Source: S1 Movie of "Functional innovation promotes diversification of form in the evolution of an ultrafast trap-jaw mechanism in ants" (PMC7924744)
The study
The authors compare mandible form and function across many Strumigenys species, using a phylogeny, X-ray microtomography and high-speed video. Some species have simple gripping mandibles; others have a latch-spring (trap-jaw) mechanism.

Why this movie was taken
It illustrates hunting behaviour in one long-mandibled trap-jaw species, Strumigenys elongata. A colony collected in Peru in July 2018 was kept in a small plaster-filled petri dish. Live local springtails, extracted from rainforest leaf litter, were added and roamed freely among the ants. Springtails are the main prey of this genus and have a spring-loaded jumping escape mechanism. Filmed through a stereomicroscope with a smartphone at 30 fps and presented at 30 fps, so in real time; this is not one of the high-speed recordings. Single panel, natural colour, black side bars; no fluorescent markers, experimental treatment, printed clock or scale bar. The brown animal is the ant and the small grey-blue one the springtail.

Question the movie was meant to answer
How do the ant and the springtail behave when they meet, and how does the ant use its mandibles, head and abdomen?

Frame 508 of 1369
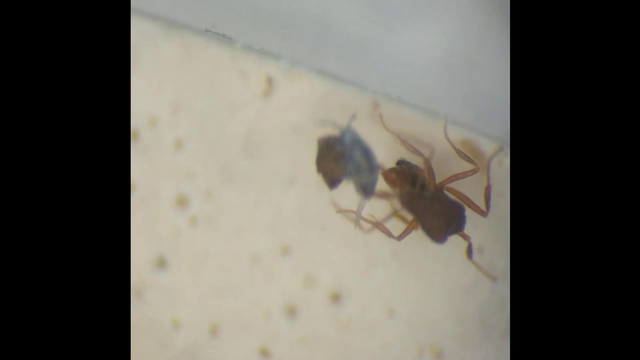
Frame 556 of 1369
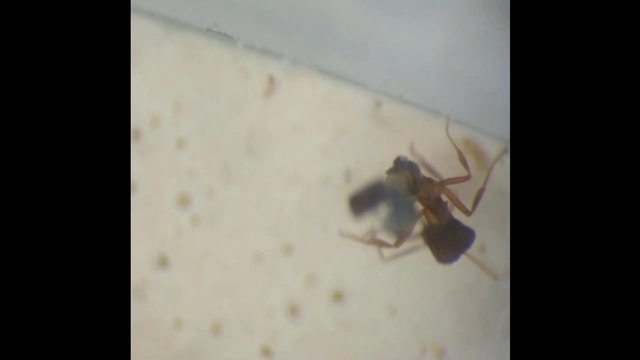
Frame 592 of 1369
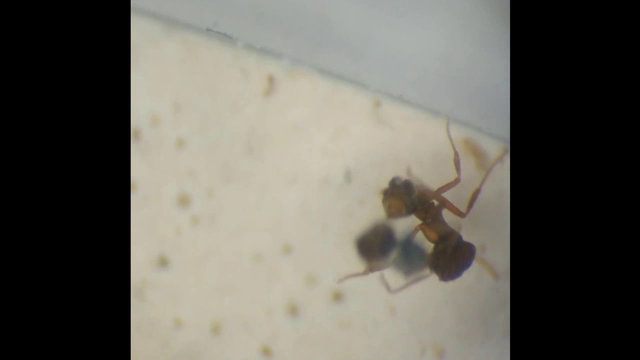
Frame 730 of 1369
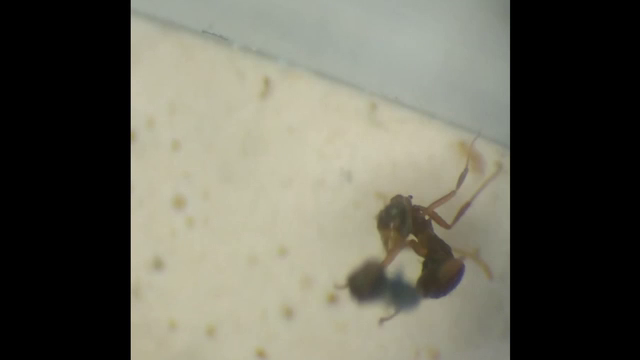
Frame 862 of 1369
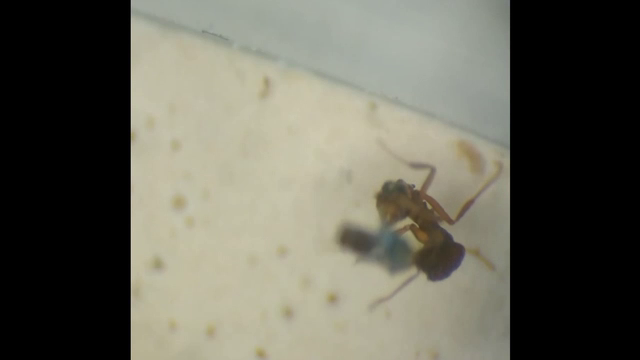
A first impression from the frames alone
A clutched object may act as an accidental shield against stinging. The dark object travels with the lifted prey for many seconds and often lies beside the region at which the gaster tip points. The ant repeatedly brings the prey to the gaster and works around the object with a foreleg, and the object is gone from the prey by frame 1017. Holding a particle could cover the soft underside and prolong handling. That protective effect is a guess: the springtail may simply grasp anything near its legs.

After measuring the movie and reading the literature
Seized springtail clutches debris; ant takes it off
In one filmed hunt, a springtail caught by a trap-jaw ant held a loose flat crumb for about 21 seconds until it was carried off along the ant's legs, but whether the crumb hindered stinging cannot be told, because the ant's abdomen first reached the side the crumb did not cover and the sting itself cannot be seen.

Whether the debris protected the springtail cannot be decided from this film. The necessary tests are absent: there is one hunt, no debris-free hunt, no side view, and no visible sting entry. The only other movie opened has no prey.

What is seen is still curious. A flat piece of debris lies under the ant's head before the strike. Frame 367 uncovers it, and by 373-376 it has moved against the seized springtail, whose legs then lie over it. When the ant raises its head, prey and debris rise together. The debris stays for about 21 s. A grip is the simplest account; adhesion by the ventral tube could help.

The position of the debris changes through the hunt. I read the gap from gaster tip to prey and to debris in 36 frames. Prey was nearer in 12, debris in 14, and 10 were undecided. In the first approach prey was nearer in 7 of 8: the gaster reached the side the debris did not cover. At 592-742 debris was nearer in 7 of 9, and just before release in 7 of 7. These are projected distances, read by one person, with prey and gaster at different focus.

Two measurements go against the ordinary account. The median tip-to-prey gap falls from 23 px just before release to 11 px after it, as a shield would predict. And motion near the prey does not clearly fall with time, so weakening by venom is not supported, though the ant's own movement confounds that measure. On the other side, the gap was only 1.5 px in the first approach and 8 px at 760-862 with debris still held, and the ant stays curled for about 7.8 s after release.

The debris turns between face-on and edge-on at 763-859. Stepping by the suspended springtail is likely (inference), but the ant's foreleg is close.

At 994-1006 the debris lies along an ant leg, clear of the prey's body; it crosses the gaster beside a flexed leg and by 1018 rests at the edge of the view. Removal by the ant's legs is therefore likely in this single release; intent is untested.

The legend and S1 Fig give strike, lift and sting without debris. The nearest opened paper concerns debris-covered beetles avoiding detection by ants. What is left is one unreported event: debris held through the lift and then removed. Paired hunts with and without particles, filmed from the side, would settle its effect.

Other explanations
1. Accidental shield that delays stinging (about 20%). For: object nearer to the tip in 14 of 36 frames, including 7 of 7 just before release; the gap then falls from 23 to 11 px. Against: prey nearer in 12 of 36, including 7 of 8 in the first approach; gap 8 px (median) at 760-862 with the object still held; posture goes on about 7.8 s after release. Sting entry never seen, so a first sting at 520-565 is possible but not shown.
2. Object stuck by the collophore or secretion rather than gripped (about 10%; a means of attachment that could act together with gripping). For: the ventral tube can adhere. Against: legs over the object early; free turning later. Not tested directly.
3. Object carried by the ant and not by the prey (under 5%). Against: it goes with the prey at 499-535 and 880-898.
4. Passive drop as the sole cause of release (about 25%). For: prey movement could not be measured, so paralysis by then is possible. Against: path along a leg and across the gaster.
5. Imaging artefact (under 2%): seen through hundreds of frames and in focus before pickup and after release.

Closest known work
Nearest opened: PMC12302502 (search passages): debris on beetles reduces detection and attack by predatory ants. Same: debris between prey and ant. Different: passive cover before attack, beetles, no object held after capture. PMC7924744 (source, passages): same hunt, without the object. PMC6351550 (search passages): springtail ventral tube can adhere and serve self-righting; no predator. PMC7828006 (search passages): Strumigenys preys on springtails; gland anatomy. PMC3092775 and PMC8780582 (not opened, search openings only): prey capture and stinging in other ants. Left as new, from one event: a springtail holding debris through a trap-jaw ant's lift, and its removal along the ant's legs. That suspended insects grip and turn light objects is established knowledge, not traced to a paper here. Older Strumigenys hunting papers were not found by this search.

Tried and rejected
Colour segmentation of the prey failed (glass, blue lens fringing, fragments). The first object segmentation selected the side bars; the second joined the object to the gaster or prey in about half the frames shown, so no turning rate is given. Frame differences in fixed boxes cannot time paralysis, since the ant moves the prey and its legs cross the boxes; prey-box medians 5.4 (592-760), 7.7 (763-862), 7.4 (1021-1120) show no clear fall, which gives no support to venom weakening the grip. Gaps were hand-read by one reader who knew the question; neighbouring frames are not independent, so no significance test was made. Checks found no paper on prey-held objects or their removal by ants.

